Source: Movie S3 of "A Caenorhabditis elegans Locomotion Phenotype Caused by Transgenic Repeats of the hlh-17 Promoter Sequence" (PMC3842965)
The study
The authors test how Caenorhabditis elegans carrying arrays of transgenes with the hlh-17 promoter, widely used to label the CEPsh glial cells of the head, crawl forward and backward on agar plates.

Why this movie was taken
It is a portion of a clip from the scoring test, in which backward crawling was rated blind to genotype from 1 (completely normal) to 10 (tight tail curl or freezing as backward movement starts). The adult is from a cross of strain VPR156 with non-transgenic N2, so it is heterozygous for the integrated array vprIs156 (hlh-17 promoter driving monomericDsRed). Transmitted light on a growth plate at 20°C; no fluorescence is shown. In these tests backward crawling is induced by touching the anterior of the body with an eyebrow hair attached to a toothpick. The movie opens with a text card, then a single view with a label such as "Backward Movement". Many frames are repeats. Scale bar 500 µm; frame interval not stated.

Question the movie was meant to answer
How does a worm heterozygous for this array move its body and tail when induced to crawl backward?

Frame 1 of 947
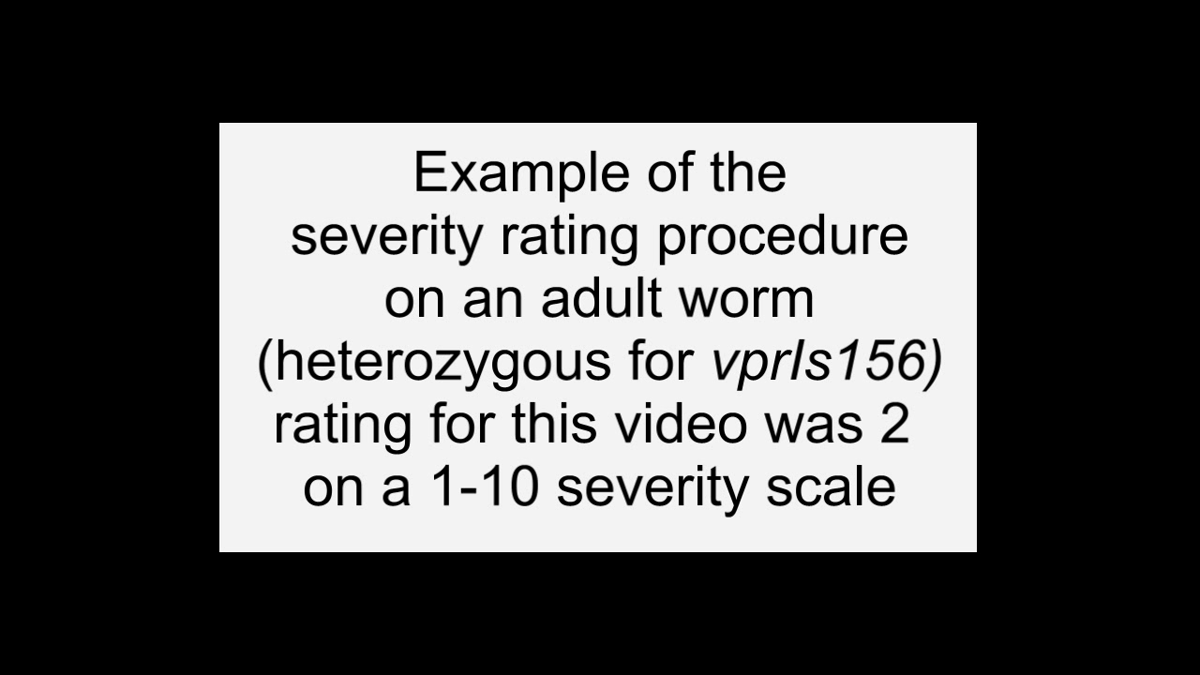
The system is an adult *C. elegans* crawling on agar, where it lies on its side and moves by passing dorsoventral bends along its body. In wild-type worms, forward crawling uses B-type motor neurons, driven by AVB and PVC interneurons, to send bends from head to tail. Gentle touch to the anterior excites the ALM and AVM touch neurons, and AVD, AVA and AVE then recruit A-type motor neurons so that bends start at the tail and run headward. Cholinergic neurons contract muscle on one side while GABAergic D neurons relax the opposite side; if that balance fails at the tail, both the curl and the reversal suffer.

This worm carries one dose of vprIs156, an hlh-17 promoter array meant to mark the four CEPsh glia, which ensheath the CEP sensory endings and wrap the nerve ring. The test asks whether the array itself disturbs backward movement, probably through its promoter DNA or neighbouring sequences acting outside those glia, though the movie cannot identify the cells.

No worm is visible yet, so its posture and gait are unknown. The opening card gives only the genotype and a blind rating of 2 out of 10, which predicts nearly normal reversal with at most slight tail bending.

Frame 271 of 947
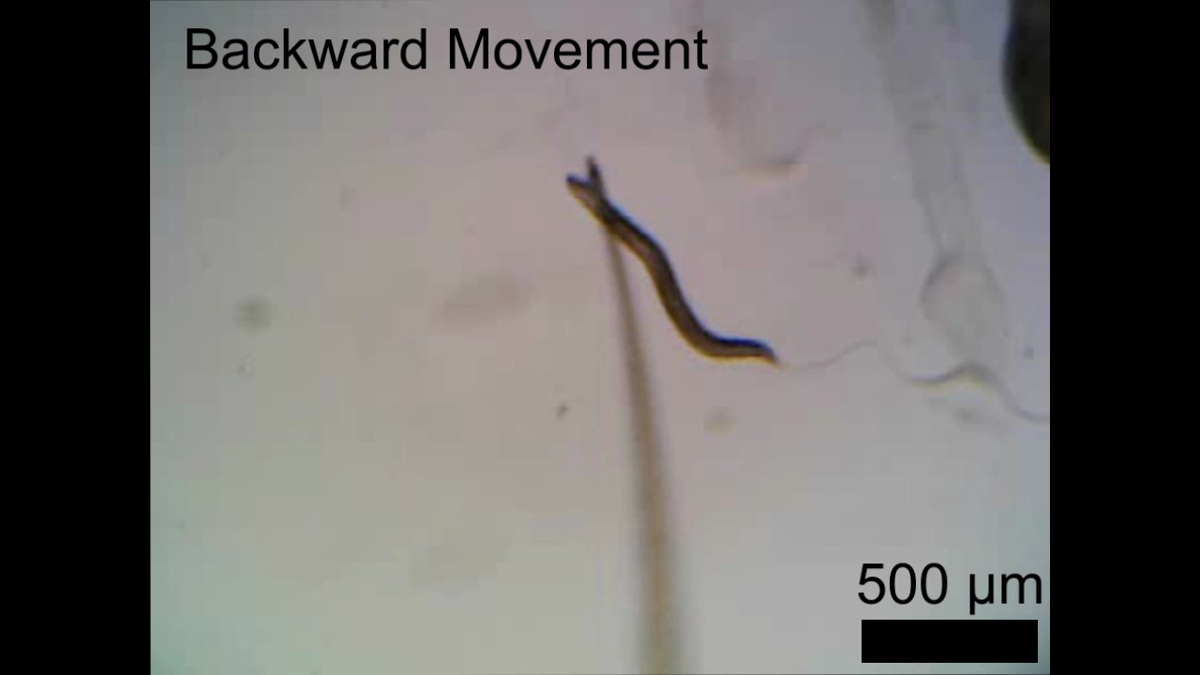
The adult is receiving the anterior touch that should switch it from forward to backward crawling. The hair crosses its body just behind the head, within the region sensed by ALM and AVM. These neurons detect gentle touch through MEC-4 channels and, in wild type, bias the command circuit toward AVA and AVD and away from AVB and PVC.

The worm's shallow S-shaped body shows dorsal and ventral muscle contracting in alternation along its length. A sinuous groove in the agar trails from the tail, so the worm probably arrived by forward crawling, its B-type motor neurons passing bends tailward. That smooth wave suggests forward drive is largely intact in this heterozygote.

The tail bends only mildly, with no curl, but this is a single posture and no backward displacement can be read from it. The informative moment is still to come, when A-type motor neurons must start a bend at the tail.

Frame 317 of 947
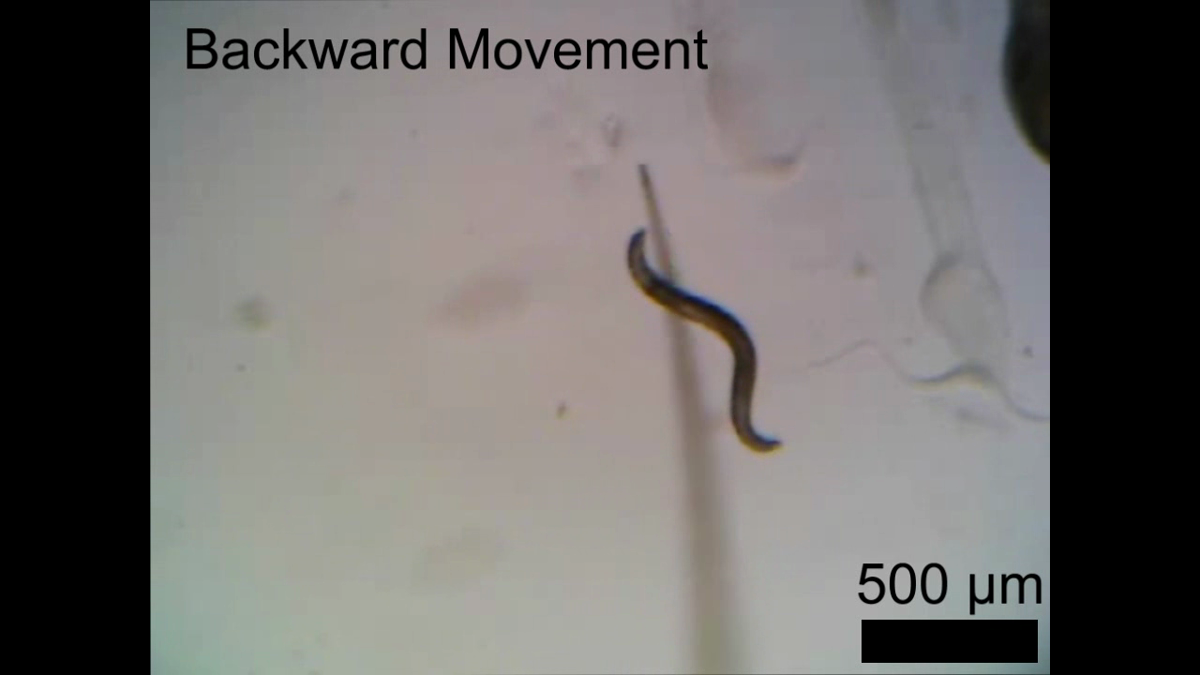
The adult has switched to backward crawling, and its tail works as the leading end. Soon after the touch, the tail bends into a short hook that deepens and then opens as the bend passes forward to mid-body, while the tail tip bends the opposite way. The bend stays nearly fixed on the agar as the body slides back through it, so the worm gains about a quarter of a millimetre with little slip. The tail also leaves its old forward groove, steering a new path.

In wild type, this tail-to-head wave comes from AVA-driven A-type motor neurons, with D neurons relaxing the opposite muscle. The alternation here suggests that both excitation and release still work at the tail. The hook is the nearest thing to a tail curl, but it resolves within the same wave and never stalls the reversal. That fits the rating of 2, although a slightly exaggerated first bend remains possible.

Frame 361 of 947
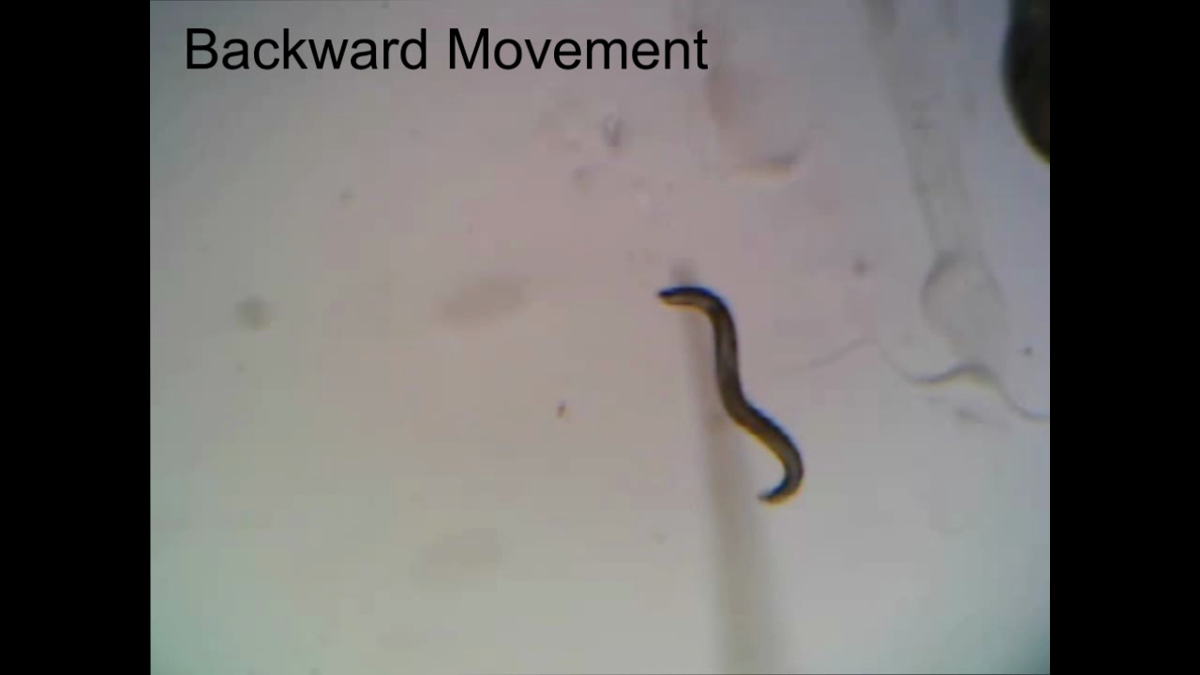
The worm is still reversing, and its tail has now bent to the opposite side, so the backward rhythm has completed its next half-cycle. The previous tail hook straightens within the first few frames. The tip then turns the other way and keeps deepening into a broad hook as the worm backs up by about 0.2 mm. The older bends shift headward along the body, and the front-most one runs out at the head, which straightens and then takes on the next bend.

This side switch suggests that contracting tail muscle is released on time, as expected if A-type neurons alternate dorsally and ventrally while D neurons inhibit the opposite side. The new hook is fairly deep and has not yet opened, so the next wave must show whether it is a mild curl or a normal bend.

The older bends also drift roughly 0.1 mm headward over the agar, so this stretch slips more than the first. The hair returns repeatedly to the anterior, probably prolonging AVA/AVD drive.

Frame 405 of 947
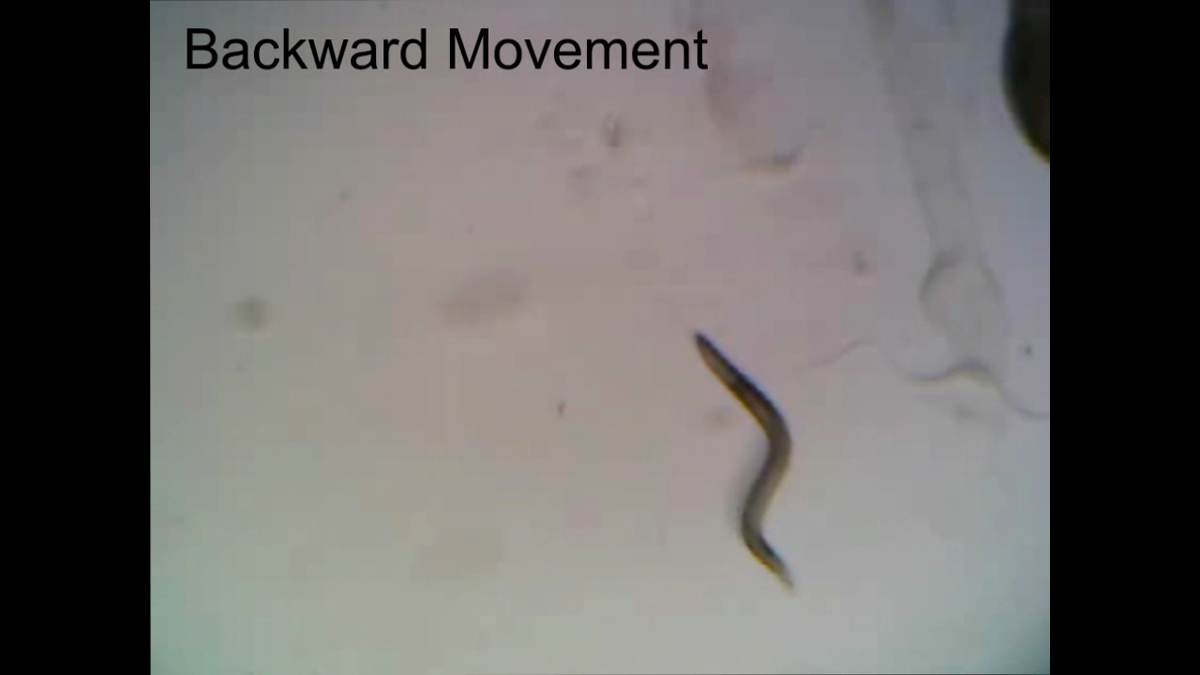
The reversal continues, and the deep tail hook left unresolved last time opens without freezing, which argues against a tight curl. As the worm backs up, the hook widens into a smooth mid-body bend. The tail tip first straightens, then turns to the opposite side, forming a bend nearly as deep, which has itself begun to open by the end. Tail muscle has thus been released and the opposite side recruited in sequence, as expected if A-type excitation and D-neuron inhibition still alternate.

By the scale bar shown earlier, this adult is about 0.8 mm long, and its body slides about 0.3 mm back through the bend. The bend itself shifts only about 0.1 mm headward over the agar, so most of the wave becomes travel. At the front, the old head bend disappears, a brief opposite bend replaces it, and the head straightens again.

The hair lifts away early, yet the worm keeps reversing, slowing only briefly near the end. AVA-driven backward drive probably outlasts the touch, as in wild type. All of this agrees with the mild score.

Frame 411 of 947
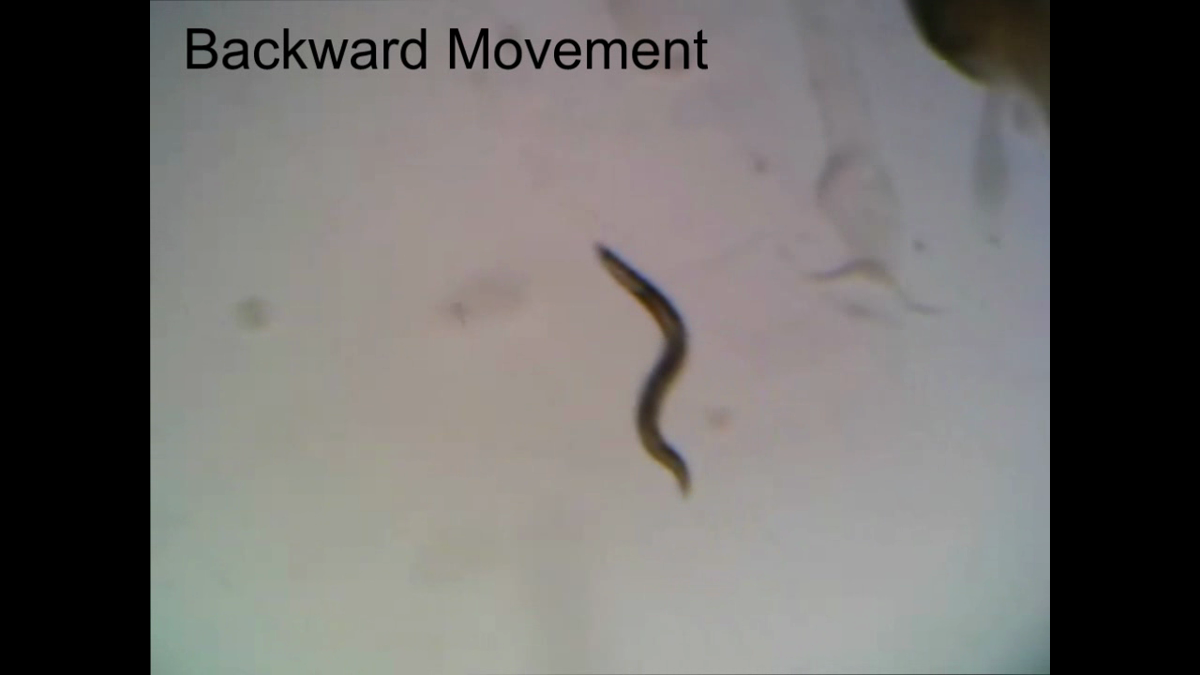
The worm is still reversing, and its tail is just starting the next alternating bend. The tail was nearly straight behind the posterior body bend, and its tip now turns gently the opposite way. Muscle there is probably switching sides on schedule, as A-type neurons excite the new side and D neurons relax the old one.

The plate was shifted during this interval, so the worm's large apparent headward jump is not forward crawling. Measured against the grooves in the agar, the worm backs up slightly, by roughly 0.05 mm. Its two main bends stay almost fixed on the agar while moving a little headward along the body, so the wave is still giving backward travel with little slip.

The hair stays off the worm, supporting the idea that backward drive outlasts touch. The new tail bend is shallow and shows no tight curl or freezing, but it is too early to know how deep it will become.

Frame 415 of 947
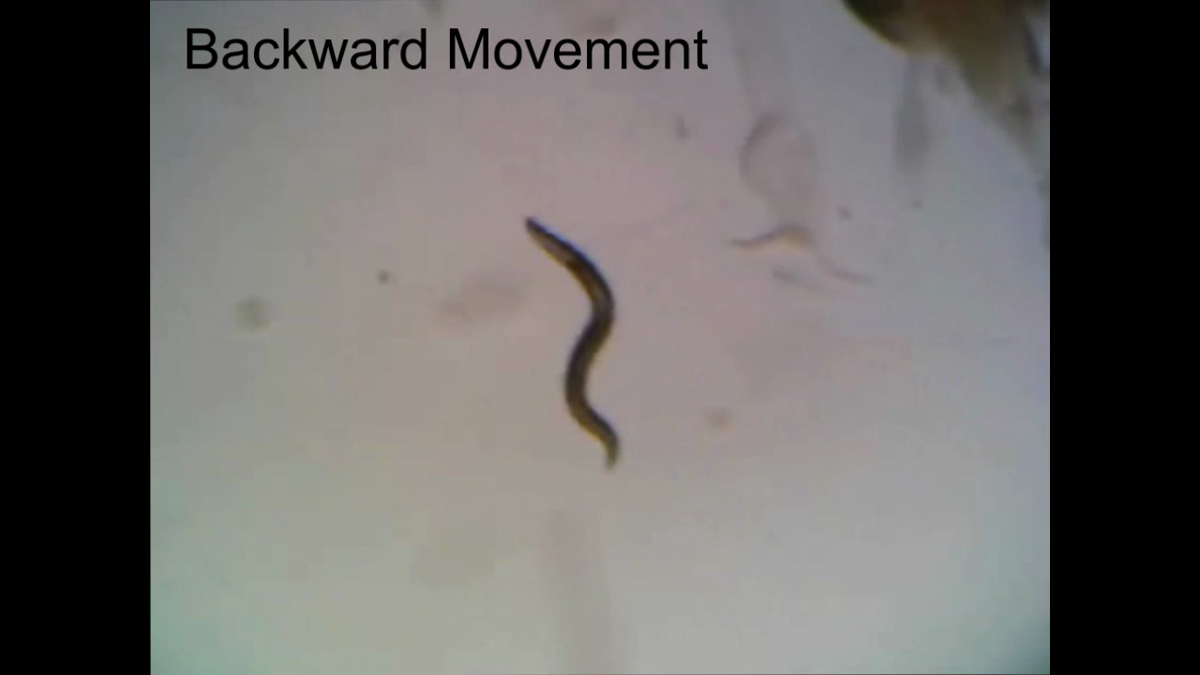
The worm continues to reverse, and the tail bend that was just starting last time is now a little deeper. The tip has turned from pointing almost straight back to curving slightly toward the opposite side from the posterior body bend. This strengthens the reading that tail muscle is switching sides, probably because A-type neurons are exciting the new side while D neurons relax the old one.

The plate shifted again, accounting for nearly all of the worm's apparent headward displacement. Relative to marks in the agar, the head retreats by only about 0.02 mm, while the two main bends hold their place within measurement error. The body therefore still seems to slide back through its bends with little slip.

The tail has neither frozen nor curled onto itself, and the hair remains off the body, so backward drive persists without new touch. The bend is still forming, so its final depth remains open.

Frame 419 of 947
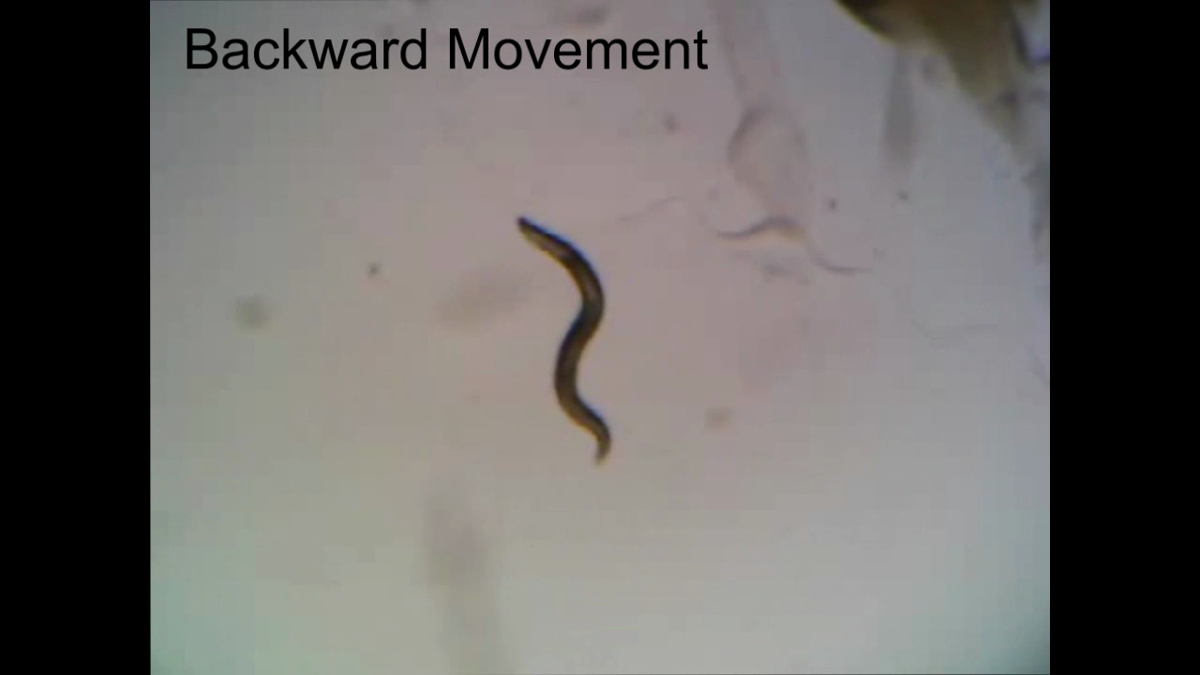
The worm is still reversing, and the tail bend that was starting has become a distinct small hook. The tip now curves clearly opposite to the posterior body bend. Tail muscle on the new side is therefore still shortening, probably under A-type excitation while D neurons relax the other side. This supports the earlier reading of a side switch rather than a tail held straight.

Measured against grooves in the agar, which moved as the plate shifted again, the head draws back by about 0.02 mm. The two main bends stay nearly fixed, so low-slip backward travel probably continues, although this small step is close to the measurement limit.

A blurred shape, probably the hair, sweeps past behind the tail without visible contact, so there is no sign of new touch driving the reversal. The hook is neither tight nor stalled, but whether it opens as earlier ones did remains to be seen.

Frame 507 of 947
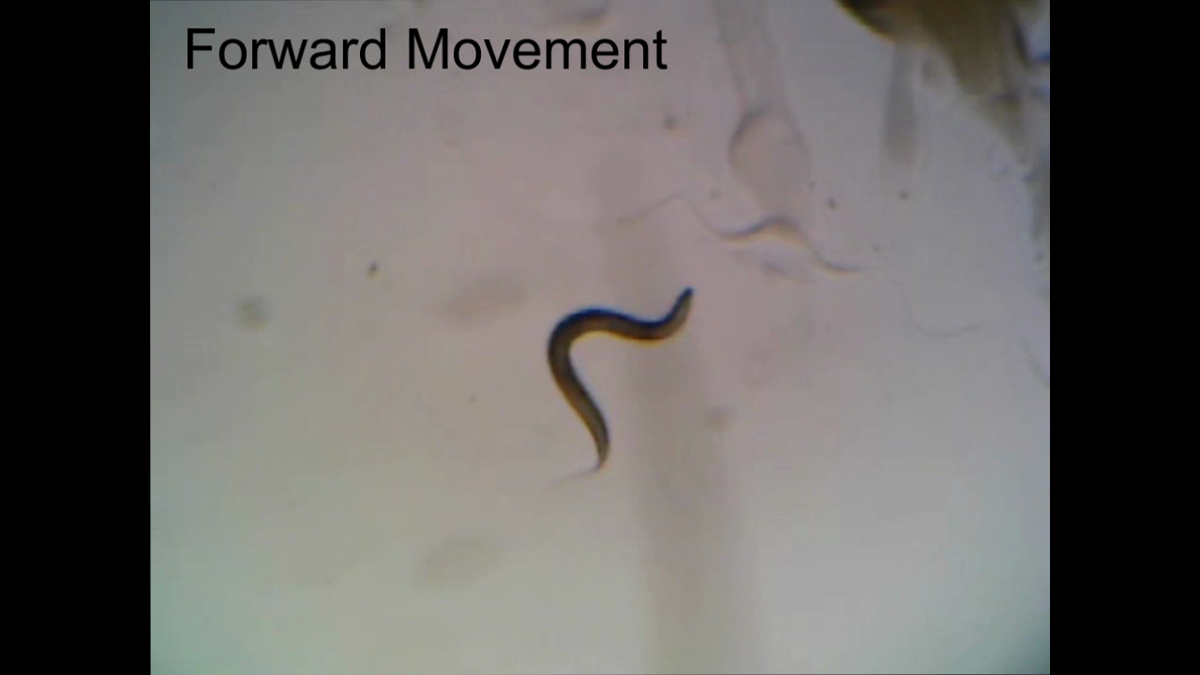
The worm has changed from backward to forward crawling after the hair reached its tail. First the small hook completed the backward cycle: it deepened, opened into a posterior bend and passed headward while the tail kept leading, so it was neither a lasting curl nor a freeze. The hair was near the tail early in this cycle without stopping the reversal. When it met the tail tip again, backing stalled with the tail held in place, and the head curled deeply to one side before leading off on a new heading.

In wild type, posterior touch excites PLM, which favours PVC and AVB and suppresses AVA and AVD; firmer contact can also engage PVC. Long touch-evoked reversals also often end by themselves in a steep head bend and a sharp omega turn [PMC3614513], so the timing favours a tail-touch cause but does not prove it.

B-type neurons probably now drive this worm. Its bend behind the head stays nearly fixed on the agar while the body slides forward through it, and the tail withdraws about a quarter of a body length, leaving a groove. Forward drive therefore looks intact in this heterozygote, and posterior touch sensing probably is too.

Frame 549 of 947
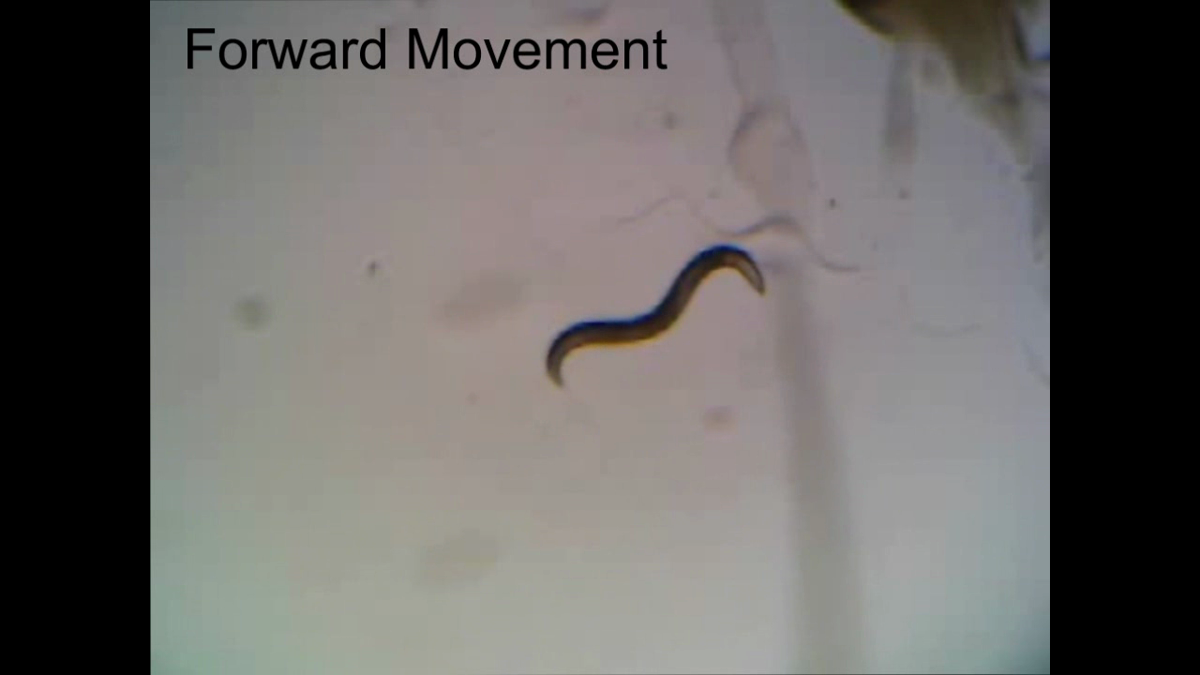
The worm keeps crawling forward, now on a self-sustaining head-to-tail wave. Its head first extends along the earlier bend, then swings to the opposite side and deepens that turn, so it adds a new half-wave at the front. In other *C. elegans* work, head motor neurons such as SMD and RMD help shape these head turns, and B-type neurons pass each bend tailward by sensing the bend of the segment ahead.

The older bends stay nearly fixed on the agar as the body slides through them. The former mid-body bend therefore becomes the tail bend, while the small opposite bend at the tail tip runs out. The tail follows this path for roughly a third of a body length, leaving a faint groove and showing little slip.

The hair comes close to the head around the turn, though contact is uncertain. Forward travel slows slightly at most and does not reverse, so AVB/B-type drive probably still dominates. The final tail bend is inherited from the body wave, unlike a curl generated at reversal onset.

